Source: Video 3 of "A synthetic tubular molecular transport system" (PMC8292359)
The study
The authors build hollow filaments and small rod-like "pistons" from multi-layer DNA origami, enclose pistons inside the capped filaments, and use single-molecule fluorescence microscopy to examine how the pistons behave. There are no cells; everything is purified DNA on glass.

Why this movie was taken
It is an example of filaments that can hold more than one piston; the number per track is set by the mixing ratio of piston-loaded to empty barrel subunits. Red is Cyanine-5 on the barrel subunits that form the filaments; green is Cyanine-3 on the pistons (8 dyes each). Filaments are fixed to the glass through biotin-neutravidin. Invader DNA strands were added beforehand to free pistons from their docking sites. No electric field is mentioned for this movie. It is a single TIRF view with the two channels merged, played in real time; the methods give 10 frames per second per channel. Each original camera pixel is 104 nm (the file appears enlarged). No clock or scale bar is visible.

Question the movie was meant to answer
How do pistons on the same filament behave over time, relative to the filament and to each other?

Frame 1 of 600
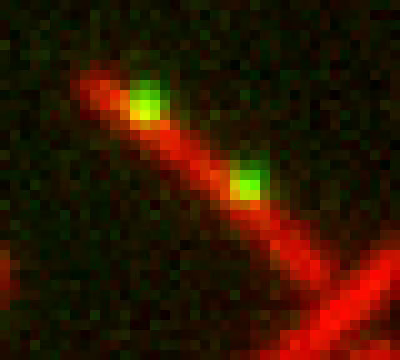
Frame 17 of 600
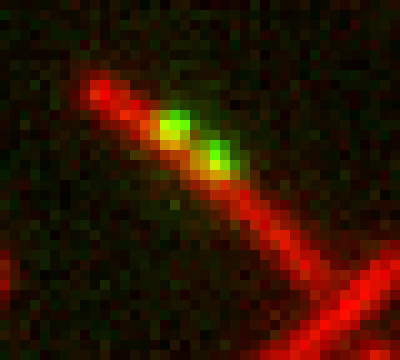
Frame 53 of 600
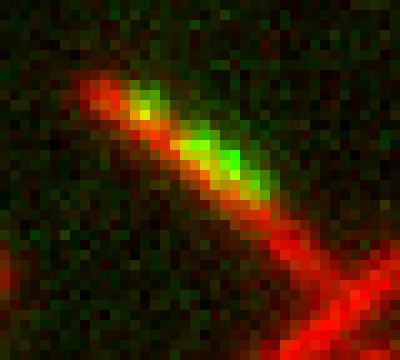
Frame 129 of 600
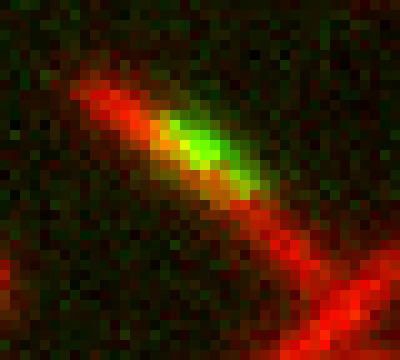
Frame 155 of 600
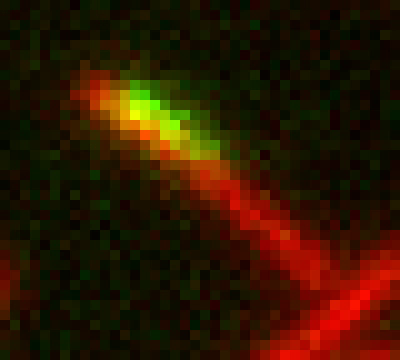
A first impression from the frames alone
The filament seems to bend slightly where the pistons are turned back. Frames: the notes call the filament straight. By eye, however, the Cyanine-5 ridge runs at a shallower angle from the free tip to about 2 µm and then more steeply to the neighbouring filament. The change is roughly ten degrees and recurs in separate frames (1, 120, 359, 599). It falls close to where pistons repeatedly stop (frames 205, 291, 445). Inference: a kinked or faulty barrel-barrel joint, or two filaments attached at an angle, could narrow or close the bore to a stiff rod. This would give the exclusion a structural cause visible in the barrel channel itself. The estimate is by eye on a coarse pixel grid, so it needs measurement.

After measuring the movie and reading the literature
Gently curved DNA tube, not a local kink
The DNA tube is slightly bent, but the bend is best described as a gentle arc along its measured length rather than a kink where the cargo turns back, and in another movie a piston travelled the whole length of a slightly more curved tube.

What could not be tested comes first: the movie cannot show why pistons stop or how wide the bore is there. That needs electron microscopy of the same filament, and a link between bends and turning points needs many filaments.

The first reader saw the filament change direction by about ten degrees near 2 um from its free tip, where pistons turn back, and proposed a faulty joint closing the bore.

The filament is not straight. The averaged Cy5 ridge bows by about 0.2 px rms around a line. Drift is at most 0.14 px, piston bleed-through 0.2-0.5%, and the crossing filament was modelled. The Cy3 piston path gives the same curvature (-0.070 +/- 0.012 against -0.078 +/- 0.002 per um).

The bend is not concentrated at the turning point. An arc of radius about 13 um fits better than a kink at 1.92 um (core rms 2.40 against 5.01) or the best single kink, at 1.23 um (3.16). An injected 10-degree kink was recovered. Against this reading, a two-kink fit is marginally better than the arc and puts one kink at 1.88 um. Five synthetic arcs gave an inner kink at 1.82-2.30 um, so this position proves little, but a kink of a few degrees remains possible.

The limit is real: no peak passes 1.93 um in 600 frames, and 0 of 36 linked tracks span it, while 4-7 span each tested site in the curved interior (overlapping pistons can swap identity).

Other movies: 3 of 3 measured filaments have curved paths, and 2 of 3 are traversed. In Movie 4 one piston covers about 2.9 um along an arc of radius 11 um, slightly tighter than here; in Movie 5 about 1.2 um. Movie 2 does not help: its filament is more curved (R 6.5 um), but no linked track spans 0.9 um and one spans 1.2 um. Movie 4's favourite dwell at 1.8-1.9 um is also not far from its best single-kink position (1.6 um), although the arc fits better there. These are weak hints that bends may slow pistons.

The idea is the authors' own: roadblocks from 'slightly angled connections' and head-to-head constrictions, with TEM examples. They do not report this filament's shape. Searches found nothing closer.

Verdict: an ordinary, distributed bend that is not shown to stop pistons. A faulty joint without visible bend is my preferred, untested cause.

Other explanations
(a) One kink of about 10 deg at about 2 um closes the bore (about 3%). For: a bend exists. Against: core rms 5.01 against 2.40 for the arc; an injected 10 deg kink is recovered.
(b) Two or more shallow kinks, one near 1.9 um that narrows the bore (about 15%). For: marginally better fit (3.20 against 3.28); weak hints in Movies 2 and 4 that pistons slow near bends. Against: pure arcs give an inner kink at 1.82-2.30 um; the outer fitted kink is larger (-5.6 deg at 0.74 um), yet 4 of 36 tracks span it.
(c) The bend is an artefact of bleed-through, drift or the crossing filament (about 2%). Against: all measured or modelled, and Cy3 curves equally.
These three and the best explanation are probabilities for the bend. For the cause of the limit, untested: (d) a faulty joint without visible bend, such as a head-to-head constriction, or a cap-to-cap contact (about 60%). For: the source reports head-to-head constrictions and shows them in TEM. Against cap-to-cap: the Cy5 dip is about 0.35 um beyond the limit, and a similar minimum at about 1.17 um lies inside the range pistons use. (e) A stuck bleached or unlabelled piston (low, untestable).

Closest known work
PMC8292359 (source, opened): the same idea, angled joints and kinks as roadblocks, with TEM examples; it does not measure the bend of a fluorescent filament against piston turning points. What is left as new is only a curvature measurement on this filament, which came out against a local kink. PMC8429550 (commentary, opened): nothing on bends. PMC4980458 (search abstract only, not opened): origami rotaxanes on axles up to 355 nm, ring on axle. Five searches showed no paper relating tube bend to piston exclusion.

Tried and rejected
Bleed-through, drift and the crossing filament as causes of the bend. Localised kink at 1.9-2.1 um. The two-kink position as evidence. Movie 4 red ridge: unusable because of overlapping filaments, replaced by piston localisations. My first statement that Movie 2 pistons pass most of a stronger curve: withdrawn, since linked tracks do not show it (0 span 0.9 um, 1 spans 1.2 um). Exact registration along the axis could not be established. Movie 6 opened but not measured.

